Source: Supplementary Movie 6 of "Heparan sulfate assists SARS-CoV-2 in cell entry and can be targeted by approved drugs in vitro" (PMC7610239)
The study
The authors study how SARS-CoV and SARS-CoV-2 Spike-bearing particles enter cultured human cells, what cell surface heparan sulfate does in this, and how a set of drugs acts on cells.

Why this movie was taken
It belongs to live imaging of actin before and after drug treatment. The U2OS cell stably expresses Tractin-EGFP, a label for actin filaments, shown here in greyscale (brighter means more label). According to the supplement, this cell was also filmed untreated (Movie 5), and this movie was taken after treatment with BNTX, an opioid receptor antagonist, at 10 µM for 5 min. Single panel, confocal live imaging. The printed clock runs from 0 to 590 s over 60 frames, about 10 s apart; it is the clock of the recording, not time since drug addition. Scale bar 2 µm.

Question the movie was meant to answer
Does the actin network of the cell change during BNTX treatment, and if so, how and where in the cell?

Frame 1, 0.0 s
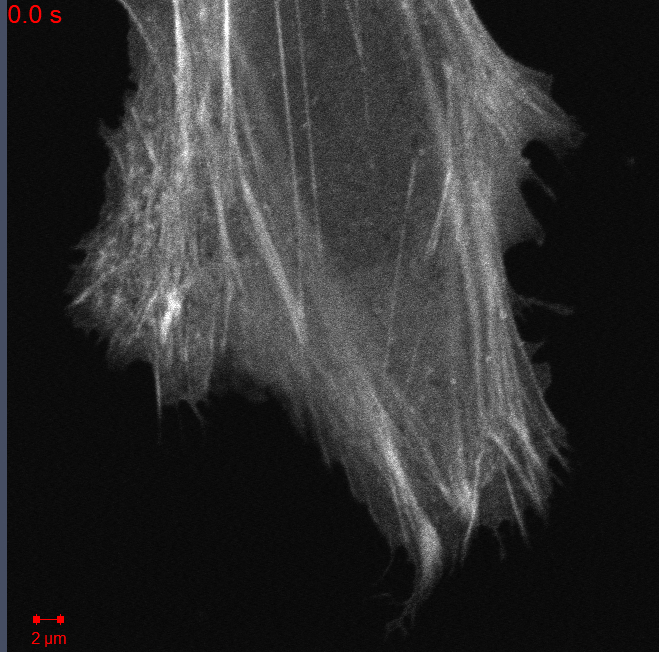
This U2OS cell is held in shape by actin filaments, which Tractin-EGFP labels by binding them, with some unbound probe adding cytoplasmic haze. In adherent cells like this, myosin II pulls on bundled filaments, the stress fibres, which are anchored at focal adhesions; at the margin, Arp2/3 and formins assemble the thin meshes and spikes that push membrane outward. The same turnover helps membrane bend inward during endocytosis, which is why actin matters for uptake of Spike-bearing particles captured by heparan sulfate. The experiment asks whether BNTX disturbs this network.

Drug is already on board. The cell still has a substantial contractile skeleton: long, nearly parallel stress fibres run along both flanks and converge on pointed corners, presumably adhesion sites. Sparse, thin cables cross the dim central zone, probably the nuclear region, and one lateral lobe carries a dense mesh with one intense actin clump. Broad lamellipodia are what it lacks. In untreated Movie 5 the same cell had smooth, actin-rimmed sheets joining the bundle tips beside the tail and rounding the upper corner; here those margins are concave, with thin spikes and a frayed tail. Sheet-forming actin was probably lost between the recordings, which would fit a drug effect, although one cell cannot exclude ordinary fluctuation.

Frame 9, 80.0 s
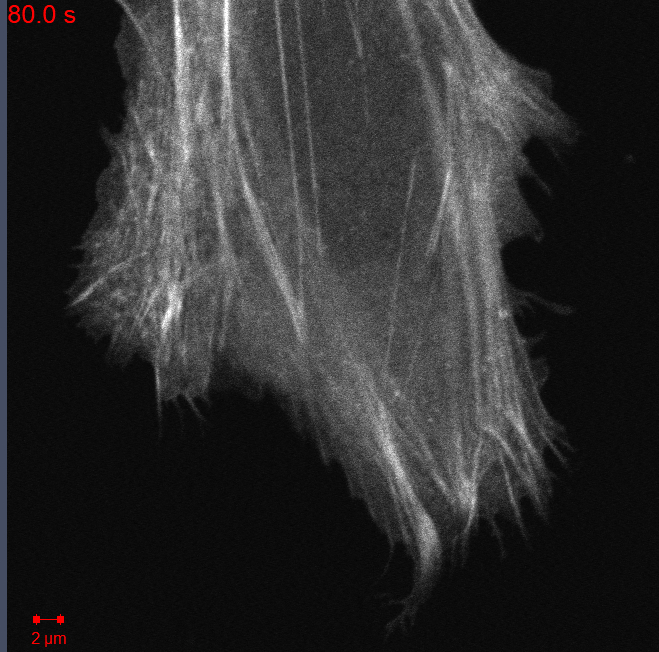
The cell keeps its contractile skeleton but the tail-bearing half has begun to draw inward. The upper stress fibres on both flanks and the thin central cables hold their course, with no fibre snapping or dissolving. The bundles that converge beside the tail, however, slide toward the cell body by about half a micrometre in 80 s, while the tail's frayed tip stays put. In untreated Movie 5 the same bundles moved no more than about 0.3 µm in nearly 5 min, so this slow slide is unusual for this cell. Myosin pulling against weakening adhesions would fit, but neither is labelled.

Assembly still shows along the flank of the lateral lobe: its free margin swells outward in shallow, rounded bulges of about 1 µm or less, most clearly toward the upper flank. Faint, smooth bulges suggest branched, probably Arp2/3-driven, actin pushing membrane. Inside the lobe the speckled mesh shifts, and short oblique bundles look more linear, perhaps through crosslinking or myosin alignment. The intense clump persists.

Small central puncta come and go, possibly endocytic actin patches. None of this can be attributed to BNTX from one cell.

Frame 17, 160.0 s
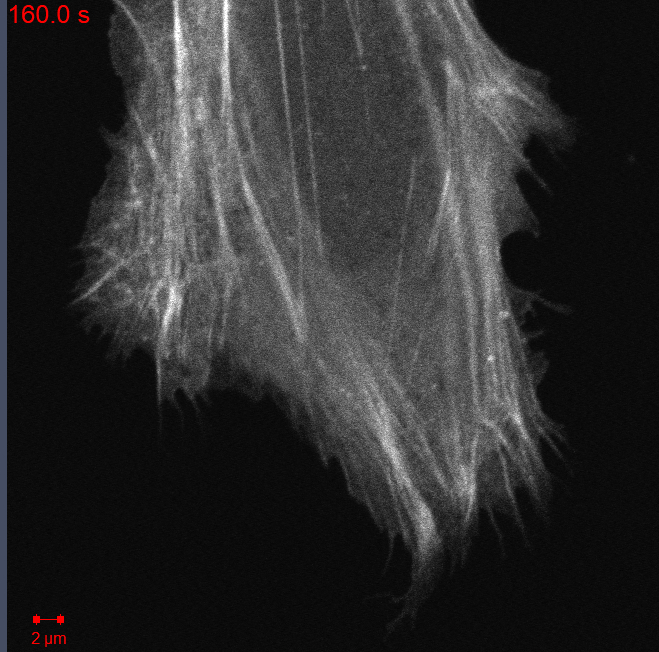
The cell reshapes its margin while the bundles near the tail keep sliding inward. By 160 s the bright ends of those bundles lie about 1 µm closer to the cell body than at the start, trailing fainter outer segments that still reach the tail. The fibres survive, so this is displacement, probably contraction with adhesion sliding, and not disassembly of the network. The upper flank fibres hold.

The lateral lobe behaves in two ways. Its upper margin still advances by up to about 0.7 µm, and the shallow bulges merge into a smoother veil, consistent with branched actin assembly. Along its lower side, the denser mesh withdraws by more than 1 µm, leaving spikes anchored in front of it. A few oblique bundles stand out behind as the mesh grows sparser.

At the opposite upper corner, actin gathers into a short crosswise band while the outer tip dims slightly. The tail's frayed end also thins a little.

A compact punctum appears among the flank fibres by about 130 s and remains at 160 s. It could be an endocytic patch or an actin-coated vesicle; the label alone cannot tell.

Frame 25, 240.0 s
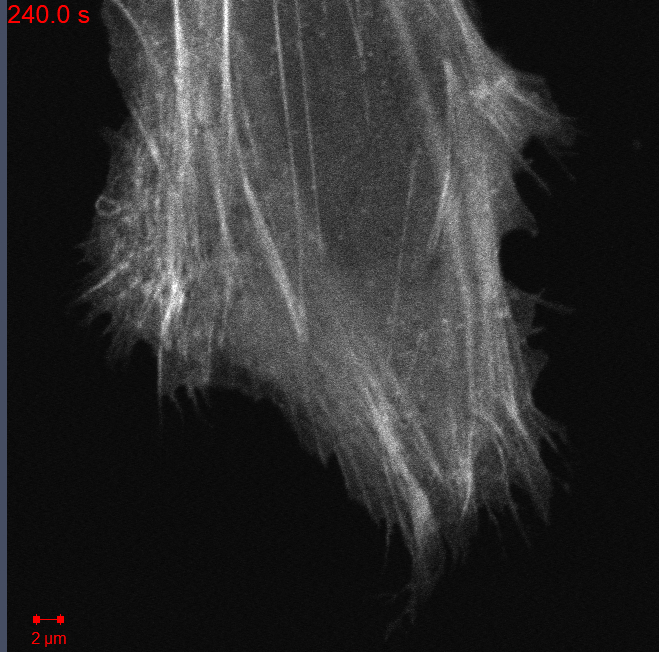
The lateral lobe is turning from advance to withdrawal, and it builds curved actin structures as it does so. By 230 s a closed actin ring roughly 1 to 1.5 µm across has formed at its free margin and persists at 240 s. It could be a small ruffle folding into a macropinocytic cup, or actin coating a vesicle; uptake itself is not visible, because the label marks neither membrane nor cargo. The bright part of the oblique bundle at the lobe's tip slides inward by between 1 and 2 µm, leaving a fainter outer strand, and the lower margin becomes more notched between its spikes. Inward pull on these bundles, as near the tail, would fit.

The bundles beside the tail have now moved about 2 µm since the start, although the faint tail tip still reaches as far. At the opposite upper corner the crosswise band remains, thin spikes show more clearly, and the concave edge above it draws back by up to about 1.5 µm. Lower on that flank, a small veil spreads between spikes, so the cell can still protrude locally. The flank punctum has gone, so it was transient. The upper stress fibres persist.

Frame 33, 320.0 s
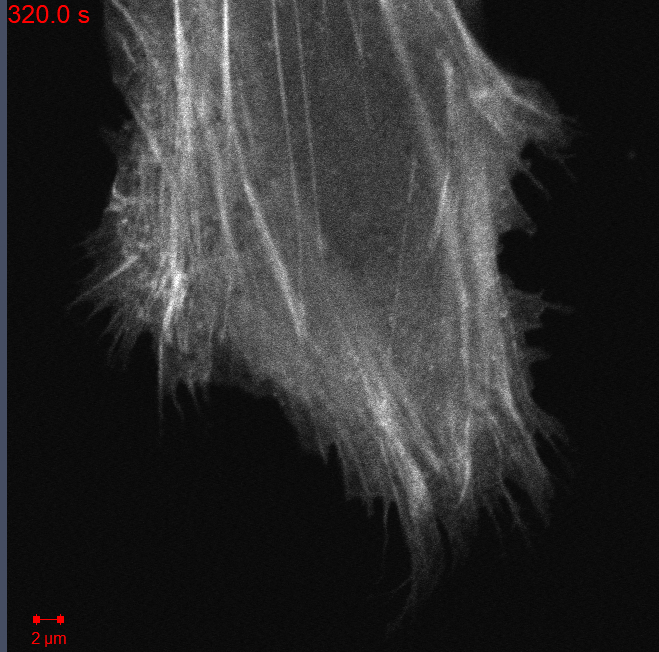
The cell now retracts on several sides at once. In the lateral lobe, the actin ring at the upper margin shifts inward and tightens into a compact bright loop by about 290 s, then loses its closed form, leaving short curls on an edge drawn back by roughly 1 µm. A ruffle collapsing as branched actin disassembles and myosin or membrane tension pulls it in would fit; cup closure is possible, but no separate actin-coated vesicle is seen moving inward. The mesh behind thins. The bright part of the oblique bundle slides inward by about another 2 µm and becomes shorter and straighter, while its outer part remains as a faint spike, so the lobe is not detaching.

Near the tail, the bundles move in by about another 1 to 2 µm. The thick bundle dims near its outer end and brightens slightly farther in, and the membrane beside it opens into a notch bridged by a thin strand, probably a retraction fibre. The faint tail tip still reaches as far. The concave edge above the opposite upper corner draws back by about 1 µm.

Stress fibres and central cables persist, so BNTX exposure shows no wholesale disassembly, but the whole network is drawing in.

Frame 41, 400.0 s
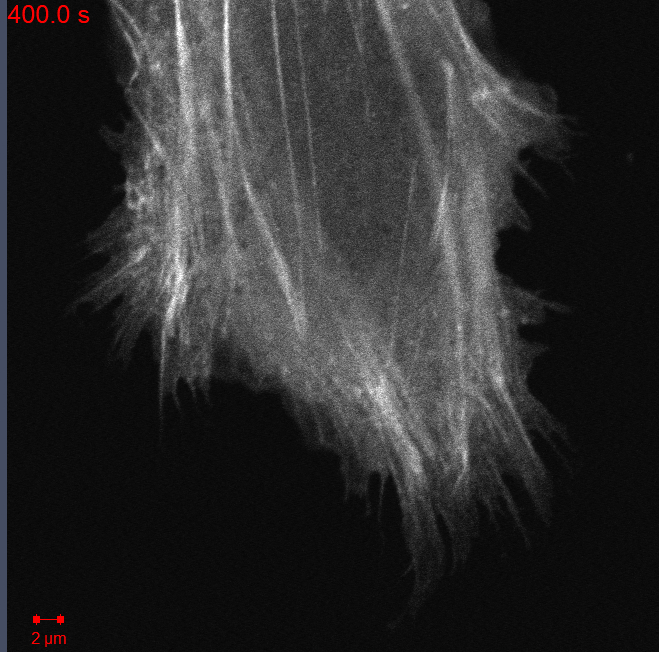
The cell continues to draw in its lobe and tail-bearing half. The lobe's upper margin withdraws by up to about another 1 µm, and the curls left by the collapsed ruffle crowd into small loops, one of which closes again as a ring about 1 µm across by 370 to 400 s. Contractile pull or membrane tension may be compacting leftover branched actin; small actin-coated vesicles are possible, but none is seen travelling inward. The bright part of the oblique bundle slides inward by about 1 µm and thickens, leaving a faint outer strand.

Near the tail, the thick bundle and its hooked neighbour move in by about 1 to 2 µm. The bright actin concentrates farther from the tip as the outer segment dims, so transport along the bundle is probably combined with distal disassembly. The notch beside the tail deepens by about 2 µm around thin strands that stay attached, which suggests that the cell body retracts while some adhesions hold. The faint tail tip remains.

At the opposite upper corner a small rounded veil bulges out by about 0.5 µm, and another faint veil spreads along the flank above it, so protrusion still works. The stress fibres shift but persist.

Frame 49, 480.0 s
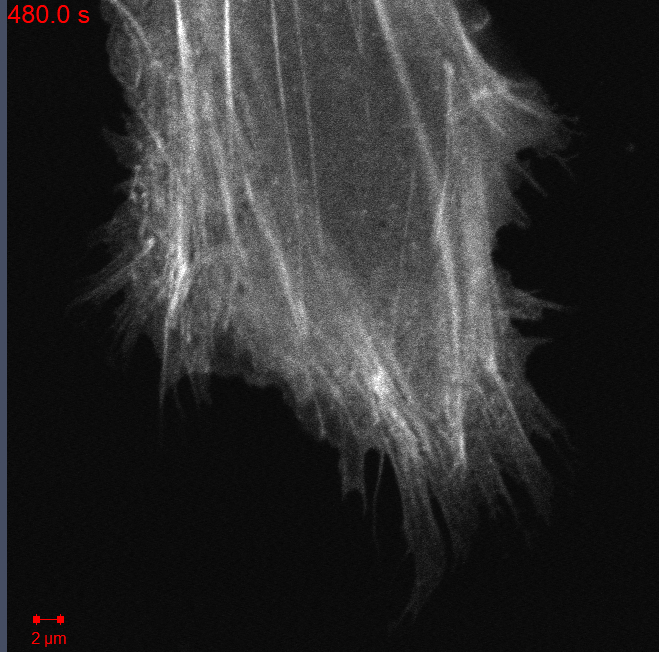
The cell protrudes again on its upper flank while the lobe and the tail-bearing half keep retracting. Above the lobe, the faint veil that had swollen out early and then blurred becomes a well-defined rounded bulge with bright rims by about 450 s, advancing by less than 1 µm; renewed branched assembly is likely, perhaps after the edge had lifted. In the lobe, the cluster of loops dims, but one ring about 1 µm across persists near the margin; no coated vesicle is seen leaving it. The oblique bundle's bright part has slid inward by another 1 µm and condensed into a bright knob, with only a faint strand outside.

Near the tail, the bundles move in by a further 1 µm or so. Actin concentrates in a compact inner patch, at its brightest so far, while the outer part dims and separates into fine strands, and the notch beside the tail deepens by about 2 µm.

On the flank opposite the lobe, a short side branch loses its free end and merges with the neighbouring stress fibre, making one kinked cable that lies nearer the cell centre. Fibres survive by being pulled together and inward, so the network contracts without collapsing.

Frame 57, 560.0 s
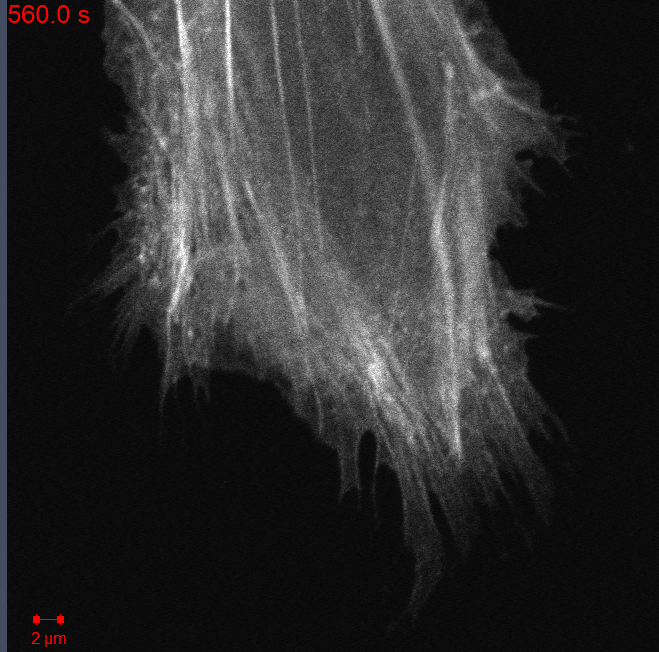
The cell now makes its clearest protrusion on the flank opposite the lateral lobe. The veil that has crept along the upper flank and the small veil at the corner join, and between about 510 and 550 s a dim, blurred zone becomes a sharp, faint sheet filling the concave edge. The sheet reaches about 2 µm beyond the dense actin, but its front advances by less than 1 µm in this interval. Probably Arp2/3-branched actin is pushing membrane between adhesions; a faint, smooth sheet fits that better than bundle-driven spikes. Protrusion therefore still works under BNTX.

In the lateral lobe, the bundle at the tip loses its bright knob and fades, leaving scattered specks, and the label remaining there is now well under half of what it was at the start. One small ring remains near the margin; nothing is seen moving inward from it as a coated vesicle.

Near the tail the bundles slide in by about another 1 µm, although the brightest patch scarcely moves and dims a little, as if actin passes into it and disassembles there. The notch deepens by about 2 µm between attached strands, and the faint tail tip holds. Retraction thus continues beside the new sheet.

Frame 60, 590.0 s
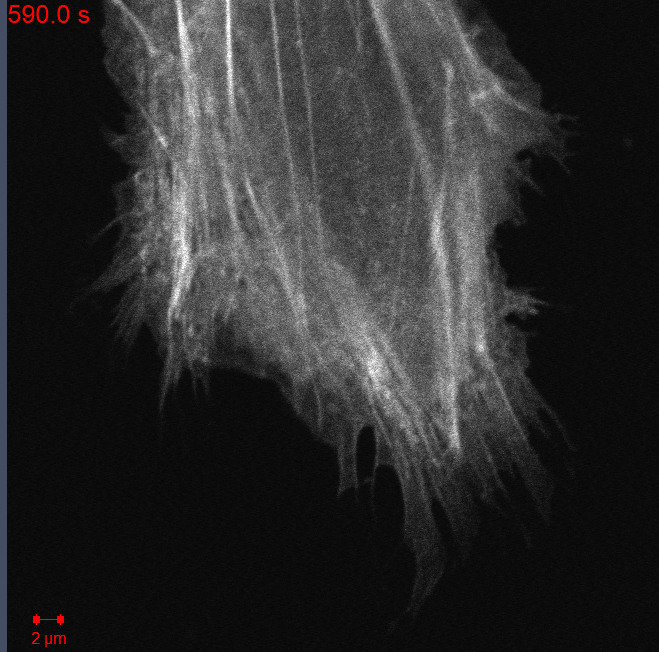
The cell ends the recording with its long stress fibres intact but drawn inward. In these last 30 s the bundles beside the tail still slide in by about 0.3 to 0.4 µm, so the retraction has not stopped, while the brightest actin patch stays in place and dims. A thin strand now crosses the notch beside the tail and closes it into a gap, as happens when membrane and retraction fibres stay attached behind a withdrawing edge. The new sheet beside the upper corner holds its ground without clearly advancing, so assembly there may roughly balance disassembly.

In the lateral lobe, the specks thin further and one near the tip fades, while a small actin ring is still visible at the margin. On the opposite flank, a small spiky protrusion opens from a compact cluster into thin strands and draws in slightly.

Over 590 s the cell's footprint in view shrinks by about a tenth, whereas the same cell untreated grew slightly over 290 s. BNTX exposure is therefore accompanied by retraction and loss of fine marginal actin, without collapse of the bundled network. One cell cannot prove that the drug is the cause.

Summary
Tractin-EGFP follows two actin systems in this U2OS cell: tensed stress fibres anchored near the margin, and faster meshes, veils and spikes at the edge. The long fibres survive, but the tail-bearing half draws inward from the first minute to the last, at roughly 0.7 µm per minute. The bright end of the hooked bundle beside the tail withdraws by between 6 and 7 µm in 590 s. Actin in the thick tail bundle also slides inward, while its brightest patch moves less. Outer segments dim and faint tips linger. The lateral lobe bulged along its upper margin until about 160 s, formed an actin ring by 230 s, and then retracted as the ring tightened (about 290 s) and broke into loops; its oblique bundle slid inward and condensed to a knob. New veils still formed, and between 510 and 550 s two of them joined as a sheet beside the opposite upper corner. Probably myosin contraction, adhesion sliding and distal disassembly combine.

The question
The network does change. The footprint in view falls by about 10%, and the lobe loses more than half its label. Bundles near the tail slide inward, and flank fibres merge into fewer, more central cables. There is no general loss of filaments.

Movie 5, the same cell untreated, gives a baseline. There the same bundles moved no more than about 0.3 µm in 280 s, the footprint grew by about 2%, and smooth actin-rimmed sheets spanned the margins beside the tail and at the upper corner. Those sheets are already missing when this movie starts. BNTX treatment is thus followed by loss of lamellipodia and a switch from slow spreading to retraction. In fibroblasts, lamellipodia need the WAVE complex that activates Arp2/3 (PMC7407199), so a fault upstream of branched actin is one guess. Cause is not proven: this is one cell, filmed untreated first, with no vehicle control, and repeated illumination or chance retraction could contribute. BNTX also carries a thiol-reactive group (PMC7179212), so an effect need not involve opioid receptors.

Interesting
First, bright bundle ends move inward while faint tips and strands remain, and from about 320 s a notch opens beside the tail, closed into a gap by 590 s. This suggests partial adhesion release and retraction fibres. I am sure of the movement and unsure of the cause. Co-imaging paxillin and myosin light chain, with blebbistatin or a ROCK inhibitor, would test it.

Second, on the flank opposite the lobe, separate fibres at 0 s become a more continuous, kinked cable by 480 s, and the cable shifts by about 2 µm toward the cell centre. Fibres may be joining end to end or sliding together. I am moderately sure; α-actinin imaging with z-stacks would separate fusion from overlap.

Third, the actin ring at 230–290 s could be a macropinocytic cup or a collapsing ruffle. My confidence in uptake is low. Central actin puncta also look scarcer than in Movie 5, but brighter haze here makes them harder to see. Fluorescent dextran, a membrane dye and labelled Spike particles would show whether cargo enters and whether BNTX changes uptake.

